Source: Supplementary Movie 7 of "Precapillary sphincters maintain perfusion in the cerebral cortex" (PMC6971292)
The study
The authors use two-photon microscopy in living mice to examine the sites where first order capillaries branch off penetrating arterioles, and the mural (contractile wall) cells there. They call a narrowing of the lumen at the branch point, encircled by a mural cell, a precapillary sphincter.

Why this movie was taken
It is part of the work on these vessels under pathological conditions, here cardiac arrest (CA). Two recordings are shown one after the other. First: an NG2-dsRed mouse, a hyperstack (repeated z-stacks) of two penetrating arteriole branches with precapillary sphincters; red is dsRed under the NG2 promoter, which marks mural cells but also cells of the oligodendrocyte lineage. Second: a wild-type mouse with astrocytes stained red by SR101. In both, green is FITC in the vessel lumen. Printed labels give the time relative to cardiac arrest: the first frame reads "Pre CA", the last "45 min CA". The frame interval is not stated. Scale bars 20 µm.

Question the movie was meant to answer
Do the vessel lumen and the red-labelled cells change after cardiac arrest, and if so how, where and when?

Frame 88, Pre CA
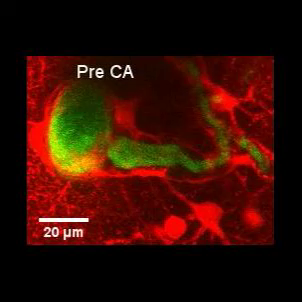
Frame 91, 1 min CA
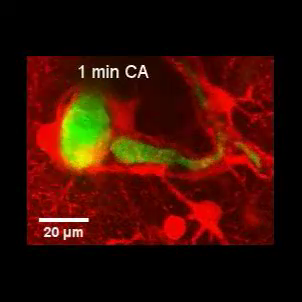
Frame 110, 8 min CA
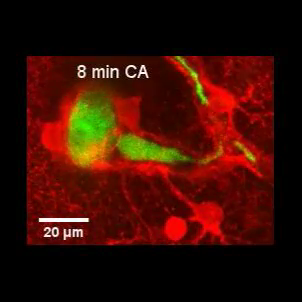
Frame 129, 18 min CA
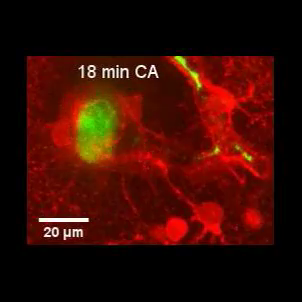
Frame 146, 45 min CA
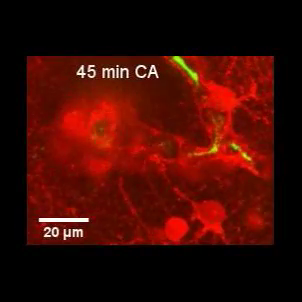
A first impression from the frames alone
Plasma loss proceeds from downstream back to the arteriole, not from the sphincter outward. Seen: the stretch beside the astrocyte is nearly empty by 1 min, the curved capillary thins at 5–8 min, the bulb becomes mottled at 9–10 min and nearly empties by 14 min, and the arteriole collapses mainly at 18–25 min. Background expectation would focus on the sphincter at the mouth. Inference: downstream mural cells may lose ion control first, or a depolarisation or calcium signal may travel upstream, or plasma may drain from the thinnest end first. The first animal does not show the same order.

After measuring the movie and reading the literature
After cardiac arrest, one branch empties mid-capillary first
In one of three vessel branches, after the heart stopped, dye left two short stretches part-way along the branch first and then receded towards the parent arteriole, while some dye further downstream stayed; the two branches in the other mouse did not show this order.

What counts against the claim first: of three branches in two animals, one shows dye receding towards the arteriole. No mural label, calcium or red-cell signal exists for that animal, so no cause can be tested here.

In that branch the pattern is real. The stretch beside the astrocyte soma dims for good by about 7 min, the narrow curve at about 8 min, the taper at 9 to 12 min, and the bulb at 12 to 14 min. Order is nearly perfect in the taper at every threshold, but weak inside the bulb, which empties almost at once. The arteriole shrinks slowly, then mostly after 16 min.

It is not a clean run from the downstream end. The distal part of the curve, lying between the soma gap and the first dark point of the curve, never empties. Loss at the curve also spreads a little downstream, and the near end of the segment past the soma recedes downstream. That segment brightens over the first minutes, then dims but stays visible to 45 min. The curve itself regains some dye late. This argues against drainage from the thinnest end and weakens one signal sweeping upstream; the front, about 3 µm per minute, is also far slower than spreading depolarisation.

While bulb dye falls about 76-89%, the astrocyte sleeve narrows 7-12%. The dye column does narrow, from 14.5 to 9.5 px in the distal bulb, so inward thickening of the unlabelled wall or some squeezing remain possible. My best guess is uneven plasma loss at mid-branch stretches that leaves two pockets, but whether those sites close is untested. Local sharpness falls near the arteriole, limiting late timings, though the bulb wall stays visible.

In the first mouse the arteriole narrows early (upper width about 73 to 34 px by 12 min). The lower branch is lost from near its mouth at 18-23 min with dye left further down; the upper branch thins in its middle and later loses its far end. Neither repeats the order.

The nearest published result is the source's own Supplementary Fig. 6 (3-7 mice): first order capillary and arteriole decline while sphincter and bulb hold, sphincter and bulb collapse from about 15 min, and only the arteriole declines after 25 min. Thus capillary-before-sphincter is already printed. Ischaemic capillary narrowing at pericytes is also known. What is left is a single-branch detail: order within the branch and persisting distal dye. Testing it needs many branches with mural and red-cell labels.

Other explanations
1. First reader: downstream mural cells fail first, or a depolarisation/calcium signal travels upstream. For: soma gap, then curve, then taper, then bulb. Against: the distal curve between them never empties, the near end of the far segment recedes downstream, 0 of 2 other branches agree; about 3 µm/min is far slower than spreading depolarisation (mm/min, established knowledge). Untested: calcium, voltage. 0.12.
2. Drainage from the thinnest end. Against: the far end keeps or gains dye. 0.03.
3. Swelling endfeet press the lumen shut. For: the authors' movie caption; lower wall moves inward, dye column narrows. Against as the main cause in the bulb: wall spacing falls 7-12% while dye falls 76-89%. Untested at the curve, where walls were not resolved. 0.2.
4. Mural or endothelial cells thicken inward within the endfoot tube. For: dye column narrows more than wall spacing (distal bulb). Needs a mural label. 0.15.
5. Axial shift/defocus. For: falling sharpness near the arteriole. Against: bulb wall stays bright, loss is graded along the axis. 0.1 as main cause.

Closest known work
Nearest: PMC6971292 (source, opened in passages): same experiment; capillary narrows before sphincter and bulb. Left as new: only the within-branch order and the persisting distal dye, in one branch.
PMC9057602 (opened at passages): ischaemia constricts capillaries at pericytes through Ca2+ and TMEM16A; same: ischaemic narrowing at discrete sites; differs: OGD and CCAO, no emptying order along an arrested branch in the passages read.
PMC11163777 (review, opened at passages): describes spreading depolarisation, vasoconstriction and CSF inflow at about 5 min of ischaemia, and post-mortem CSF intake; differs: fluid outside the vessel.
PMC12634987 (opened at passages): sphincters and bulbs in blood-pressure surges; no arrest order in the passages read.
PMC11976724 (opened at passages): pericyte review; nothing on emptying order there.
PMC6701129 (abstract only): retinal ischaemia, delayed alpha-SMA pericyte contraction.
PMC4487786, PMC7375109, PMC3976267: recalled ids, not in the collection, untested leads.

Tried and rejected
Strict distal-to-proximal order for the whole branch: rejected, distal dye persists. Lasting emptying at the soma by 1 min: rejected, partial recovery by 3 min. Pure defocus for the bulb: disfavoured, not excluded. Endfoot squeeze as main cause in the bulb: disfavoured, not excluded. Phase-correlation shifts on the upper soma (near zero in every frame) and star cell (over 10 px jumps) were not relied on. Proximal-bulb wall spacing was discarded because its upper peak ran to the window edge. First-animal widths use fixed windows while its tissue drifts, so they are approximate.

